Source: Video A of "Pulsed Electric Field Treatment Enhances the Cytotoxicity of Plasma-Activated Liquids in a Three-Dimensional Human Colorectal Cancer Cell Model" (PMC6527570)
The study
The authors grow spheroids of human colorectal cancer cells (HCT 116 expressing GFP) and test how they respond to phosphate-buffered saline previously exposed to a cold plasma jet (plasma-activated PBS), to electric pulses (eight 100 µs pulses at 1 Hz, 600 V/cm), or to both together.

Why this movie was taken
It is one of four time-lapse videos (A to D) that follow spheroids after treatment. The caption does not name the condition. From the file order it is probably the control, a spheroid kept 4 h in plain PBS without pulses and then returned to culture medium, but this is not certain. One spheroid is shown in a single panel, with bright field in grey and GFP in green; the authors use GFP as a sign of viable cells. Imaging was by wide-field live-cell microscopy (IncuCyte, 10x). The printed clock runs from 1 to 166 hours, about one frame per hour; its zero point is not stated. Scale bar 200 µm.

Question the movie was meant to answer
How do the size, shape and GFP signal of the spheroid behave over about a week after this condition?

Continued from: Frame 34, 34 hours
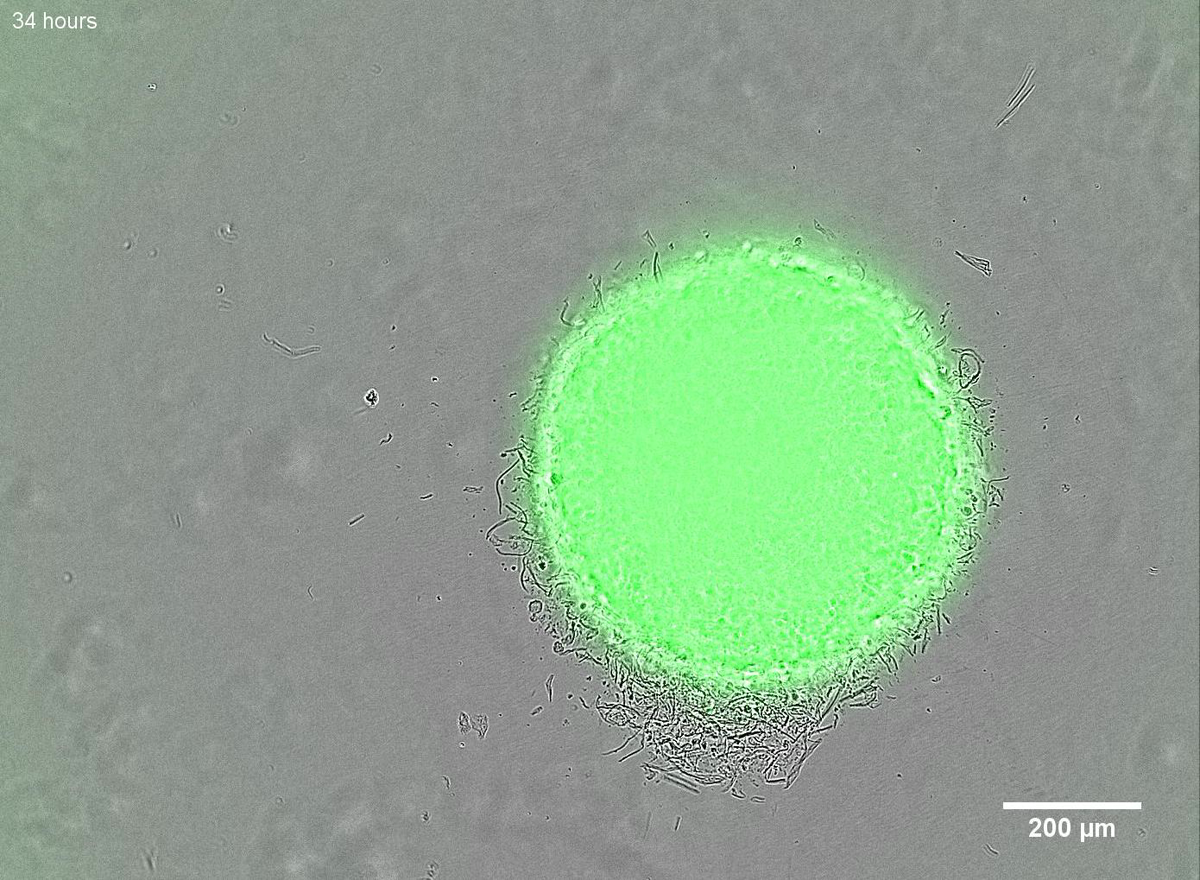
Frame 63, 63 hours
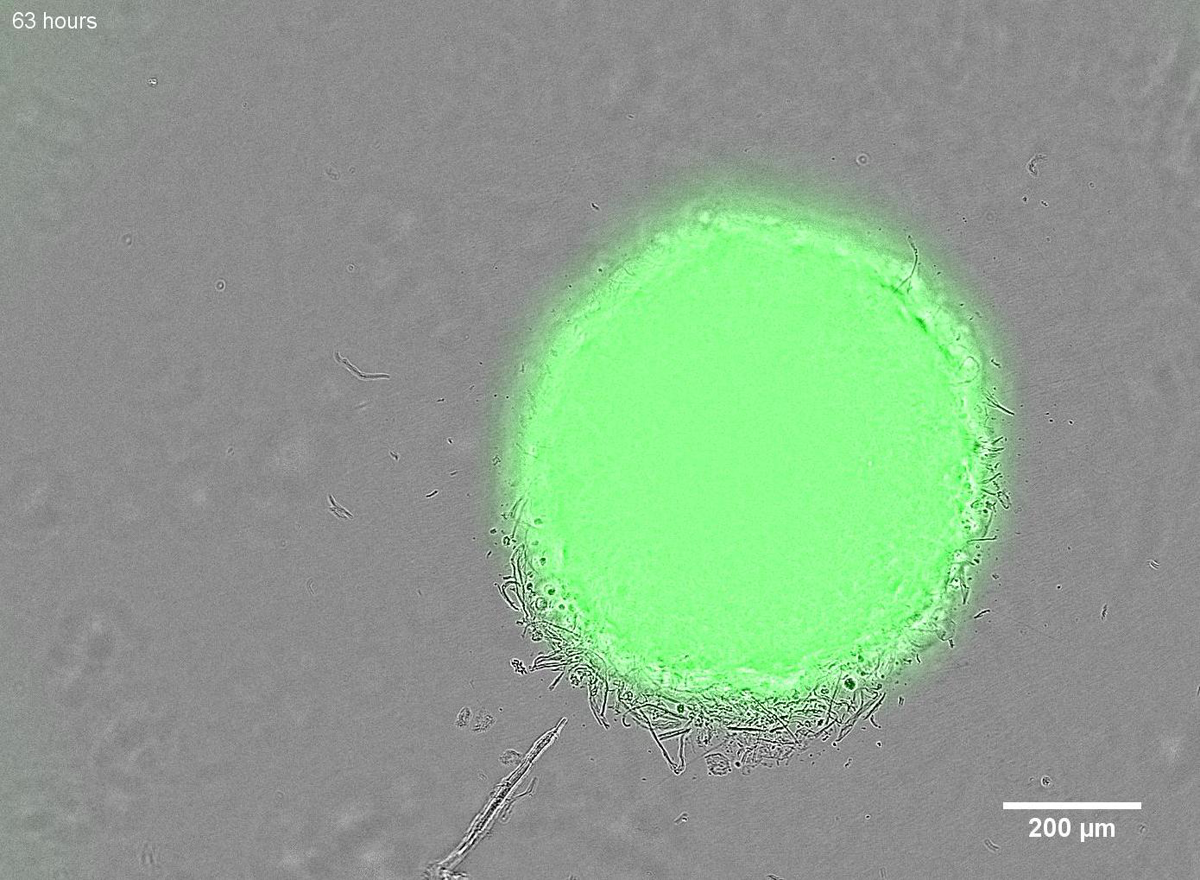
The spheroid is still growing, but more slowly. It has widened from about 640–660 to 710–730 µm, roughly 30–35% more volume at constant shape, over 29 h; a similar gain took only 17 h before. Its diameter now rises by a little over 2 µm per hour, against about 3 before 34 h. Its sharply focused edge at 58 h fits the same trend, so the blur I worried about at 34 h does not explain the increase.

Slowing would fit diffusion limits: as the mass enlarges, a smaller fraction of its cells lies near the oxygen and glucose supply, so division at the rim probably has to offset more quiescence or death inside. Part of the earlier, faster gain could also have been cells still re-spreading after the first hours. Flattening cannot be excluded.

The outer cells remain a cohesive layer at 58 h, with only shallow bumps and few loosely attached cells. Strong GFP now obscures more of the inner cell texture, as a thicker mass or more GFP would cause, but saturation prevents choosing and hides the core. Small dark round bodies along the lower-left rim could be shed or dying cells or debris. The large new fibre lacks GFP, so it is not an outgrowth.

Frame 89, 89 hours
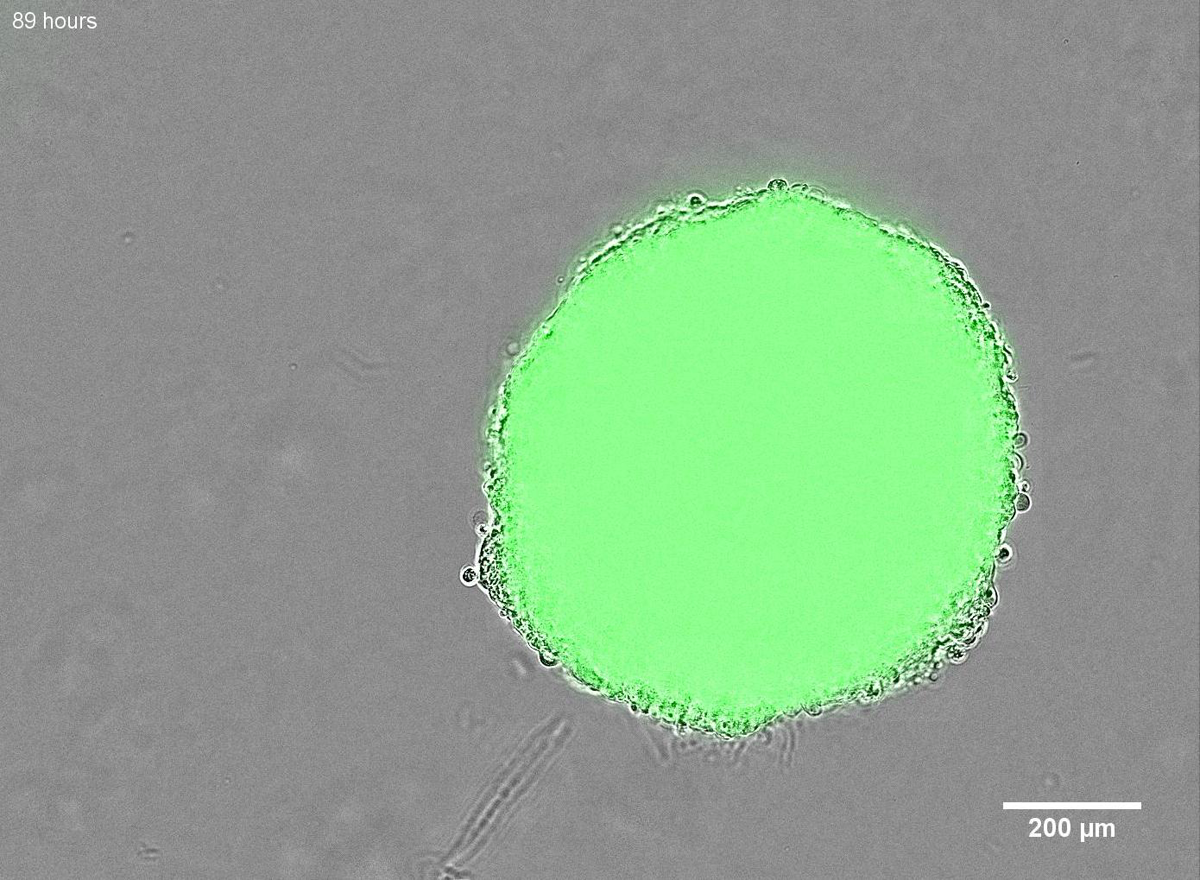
The spheroid keeps growing, with division still outpacing death and shedding. It has widened from about 710–730 to 770–795 µm, roughly 25–30% more volume in 26 h at constant shape. Its diameter still rises by about 2–2.5 µm per hour, so the slowing I noted at 63 h has not gone further. A nearly steady gain in diameter would fit division mainly in a nutrient-fed outer shell, though flattening remains possible.

Focus now lies near the widest outline, and the outer cells form a continuous layer with strong GFP almost to its edge. Small rounded cells stud the surface, and granular, weakly fluorescent clumps sit on the lower flanks. One rounded cell on the lower-left flank seems to persist for about five hours, longer than typical mitotic rounding, so it is probably loosely attached or dying. Few free cells surround the mass, so visible shedding is limited. Saturation still hides any necrotic core.

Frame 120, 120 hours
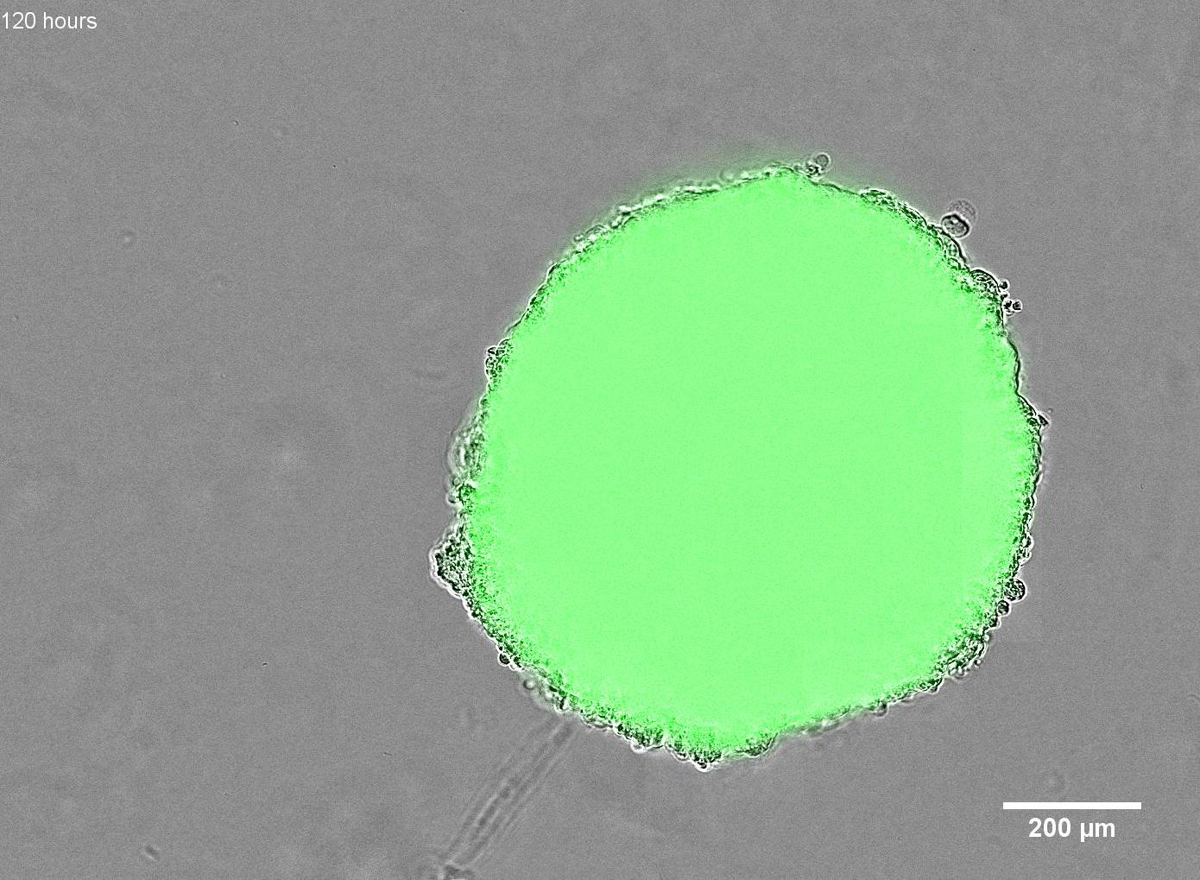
The spheroid is still growing, with division exceeding cell loss a few days after the presumed treatment. It has widened from about 770–795 to 830–860 µm, roughly 20–25% more volume at constant shape. The gain of about 2 µm per hour is slightly below the earlier pace, consistent with division in a nutrient-fed shell, perhaps with more cells lying deep; flattening remains possible.

Growth is becoming less even: the lower-left clump, a low patch at 89 h, is a distinct granular mound by about 104 h and juts about 40–50 µm by 115–120 h. Its weak GFP makes accumulated dying or loosely attached cells likely, though a thin bud of live cells would also look dim. A rounded cell stays at or near its tip through most of this time, far longer than mitosis. On the opposite upper flank, a pale, balloon-like body persists for about five hours, resembling a swollen dying cell.

The whole mass also rocks by a few degrees, first one way and then back, between 105 and 118 h, so it is probably only loosely attached. The rest of the rim remains continuous and GFP-positive, with few free cells, so such loss looks local. Saturation still hides the core.

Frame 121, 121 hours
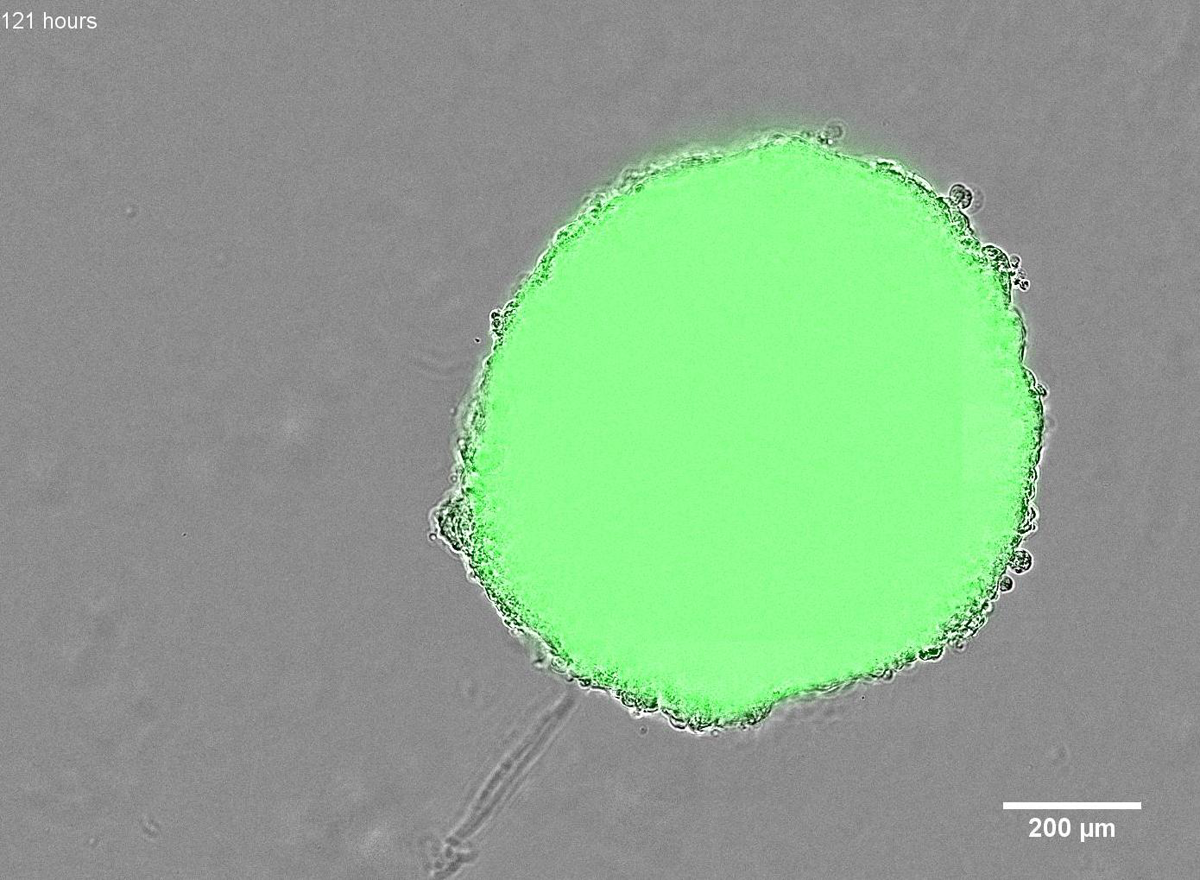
The spheroid shows no measurable growth over this hour, as expected at its recent pace of about 2 µm per hour. Its size and outline are unchanged, and GFP still reaches almost to the edge, so nothing suggests sudden cell loss. Most of its roughly 50 µm displacement is a shift of the imaged field, because marks in the surroundings move the same way. Beyond that, surface landmarks on opposite flanks turn slightly in one direction, which suggests the mass still rests loosely on the well.

Only loose surface cells clearly change. On the upper flank, the pale balloon-like body moves from above its darker neighbour to beside it, while that neighbour loses its sharp refractile outline and becomes mottled. Rolling on a weak attachment, or blebbing and breakdown of a dying cell, could explain this; without a death marker I cannot choose. The granular mound on the lower-left flank stays in place, with no burst of shedding from it, so visible cell loss remains local.

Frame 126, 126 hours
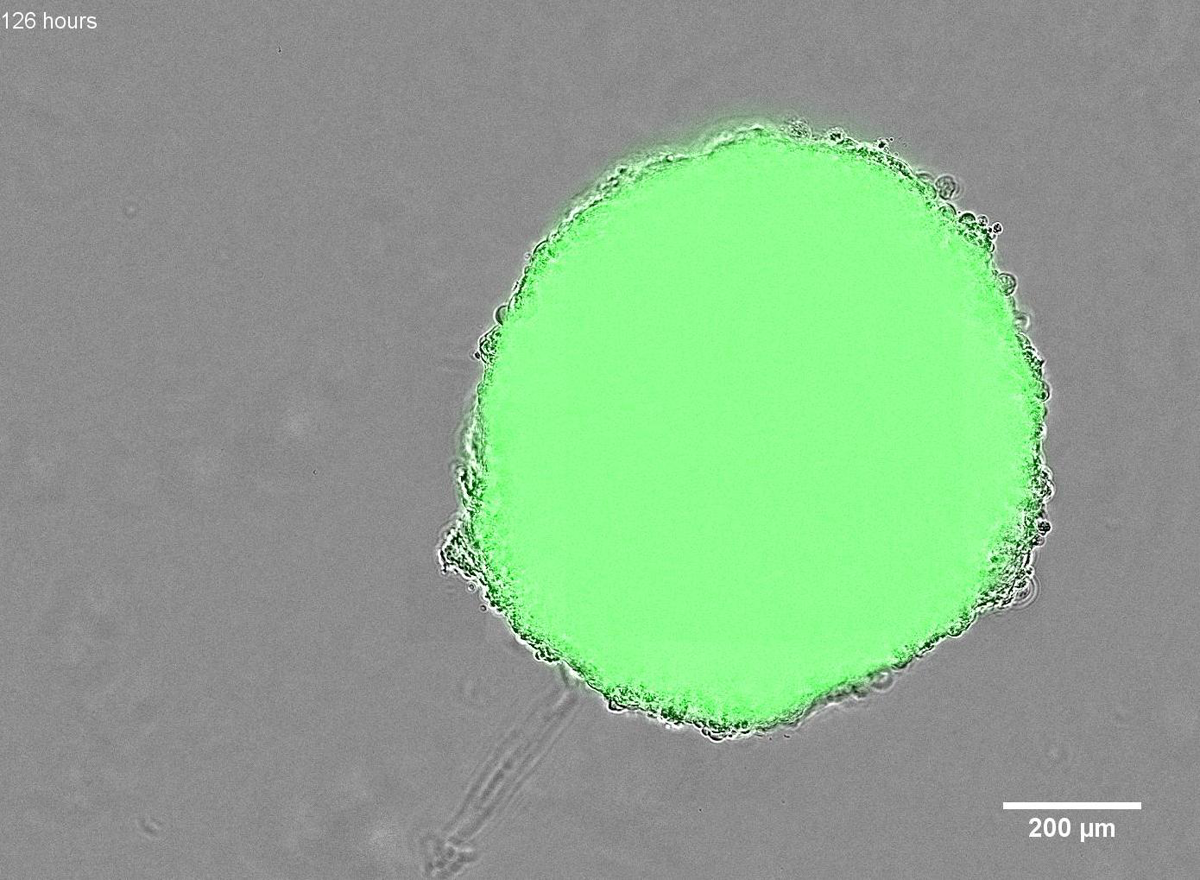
The spheroid is slowly turning as one cohesive body while it keeps growing at about its recent pace. Marks in the surroundings stay put, yet landmarks on opposite flanks, including the granular mound and the upper-flank cell cluster, move in the same rotational sense by roughly 5–10°, mostly after 124 h. This strengthens the view that it rests loosely on the well; uneven growth or fluid movement could turn it. The mound travels with the body, so it is attached rather than debris lying beside it. The body is perhaps 10–20 µm wider, but rotation and focus make that uncertain.

The surface cells keep turning over. The pale balloon-like body is no longer distinct after 121 h, and its neighbour becomes a paler, mottled sphere by 126 h, as a swelling, dying cell might. Below it a rounded cell becomes distinct at 124 h and persists to 126 h; mitotic rounding or extrusion could explain it. GFP still reaches almost to the edge, and few cells float free, so visible loss stays local.

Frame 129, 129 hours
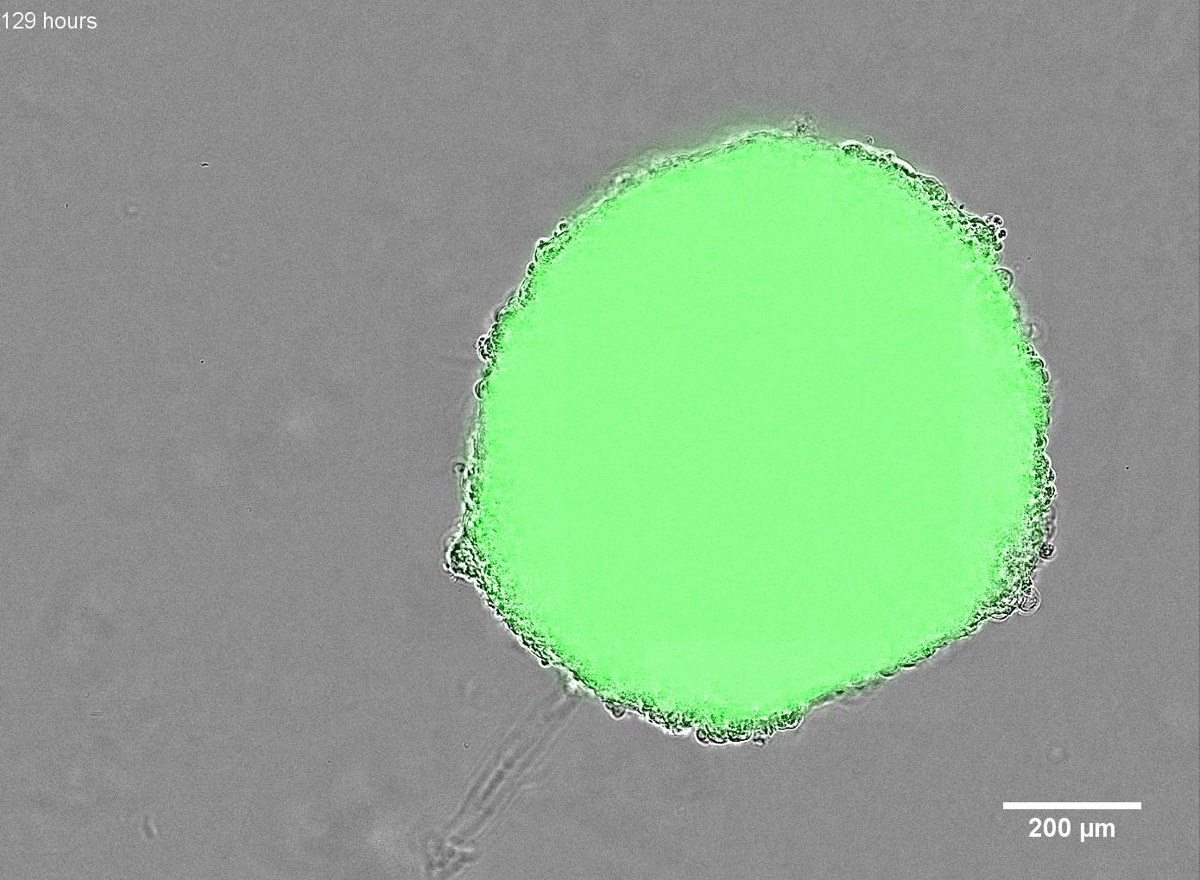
The spheroid has paused its turning and now changes mainly at its surface. The mound and the upper-flank cell cluster stay almost in place, so the rotation seen at 124–126 h was not a steady spin; a brief settling or fluid disturbance could explain it. The body remains roughly 830–880 µm across, and the few micrometres of growth expected in 3 h would be within measurement error.

The pale, mottled sphere on the upper flank is visible at 127 h but gone from 128 h. A swollen dying cell could have burst or detached, though it may also have left focus. A similar large, pale body on the lower-right flank persists, becoming smaller and more distinctly outlined after 127 h; breakdown or a focus change could account for this. The mound becomes slightly denser and less spiky, perhaps through loss of loose cells or tighter packing.

Elsewhere the rim stays continuous and GFP-positive, with no crowd of shed cells, so this turnover remains local.

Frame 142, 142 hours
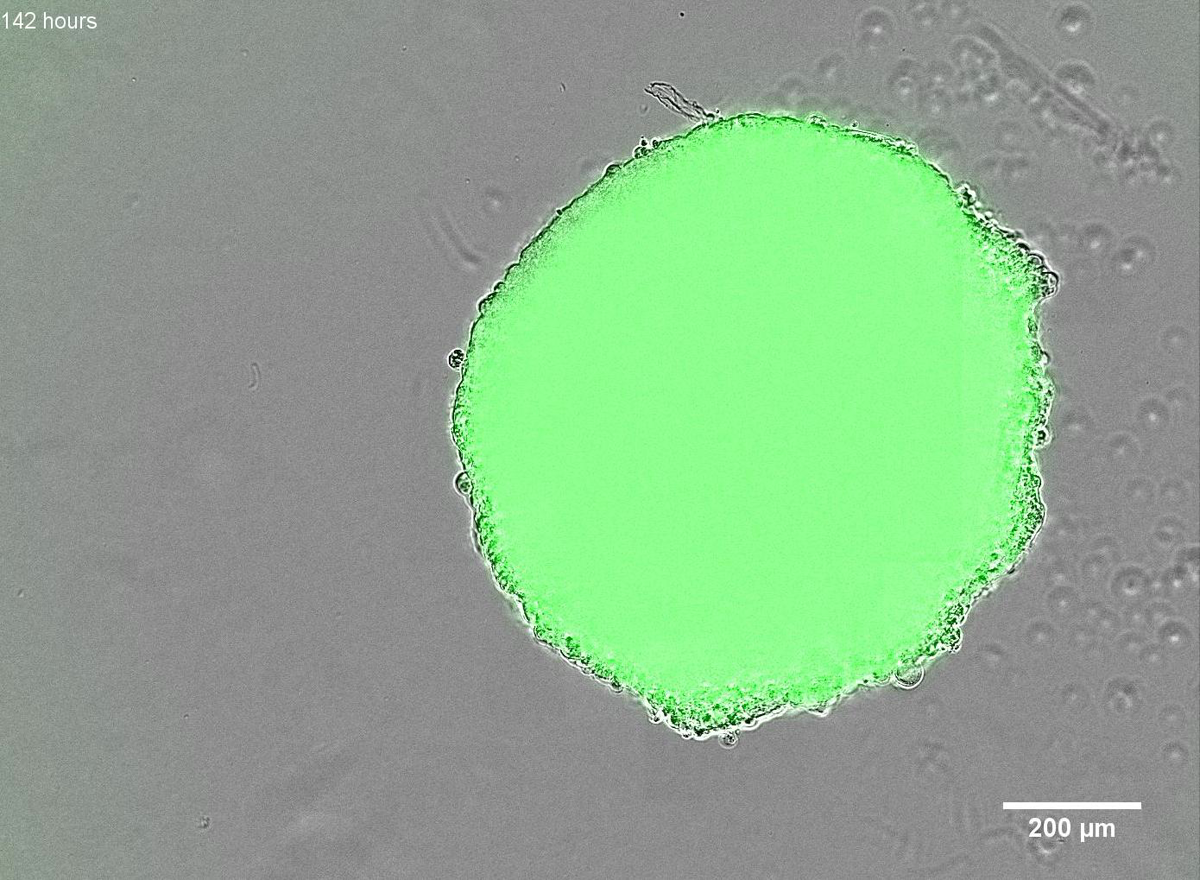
The spheroid kept growing until 141 h, though more slowly, and was then disturbed by what is probably a medium change. By 141 h it measured about 880–915 µm, against 855–885 µm at 129 h, a gain of roughly 1–2 µm per hour rather than the earlier 2 or more. Division still outpaced loss, but deeper cells short of oxygen, or medium not visibly renewed since about 5 h, could be holding it back. Meanwhile the lower-left mound spread into a broader granular patch, and a loose clump on the lower-right flank, prominent at 137 h, shrank by 140 h through detachment or compaction.

Between 141 and 142 h the long-standing fibre disappears and fluorescence returns along one side of the background, as it did at 5 h; the companion Videos B and C show the same return of background at the same hour. The flank landmarks no longer match, so the body has probably turned. The mound's apparent loss, and the slightly smaller outline, therefore need not mean cell death.

Many blurred round bodies without obvious GFP now lie nearby. They could be previously shed dead cells, debris or bubbles; if cells, my repeated inference of limited shedding was too confident. The rim itself stays continuous and GFP-positive, so the spheroid withstood the disturbance.

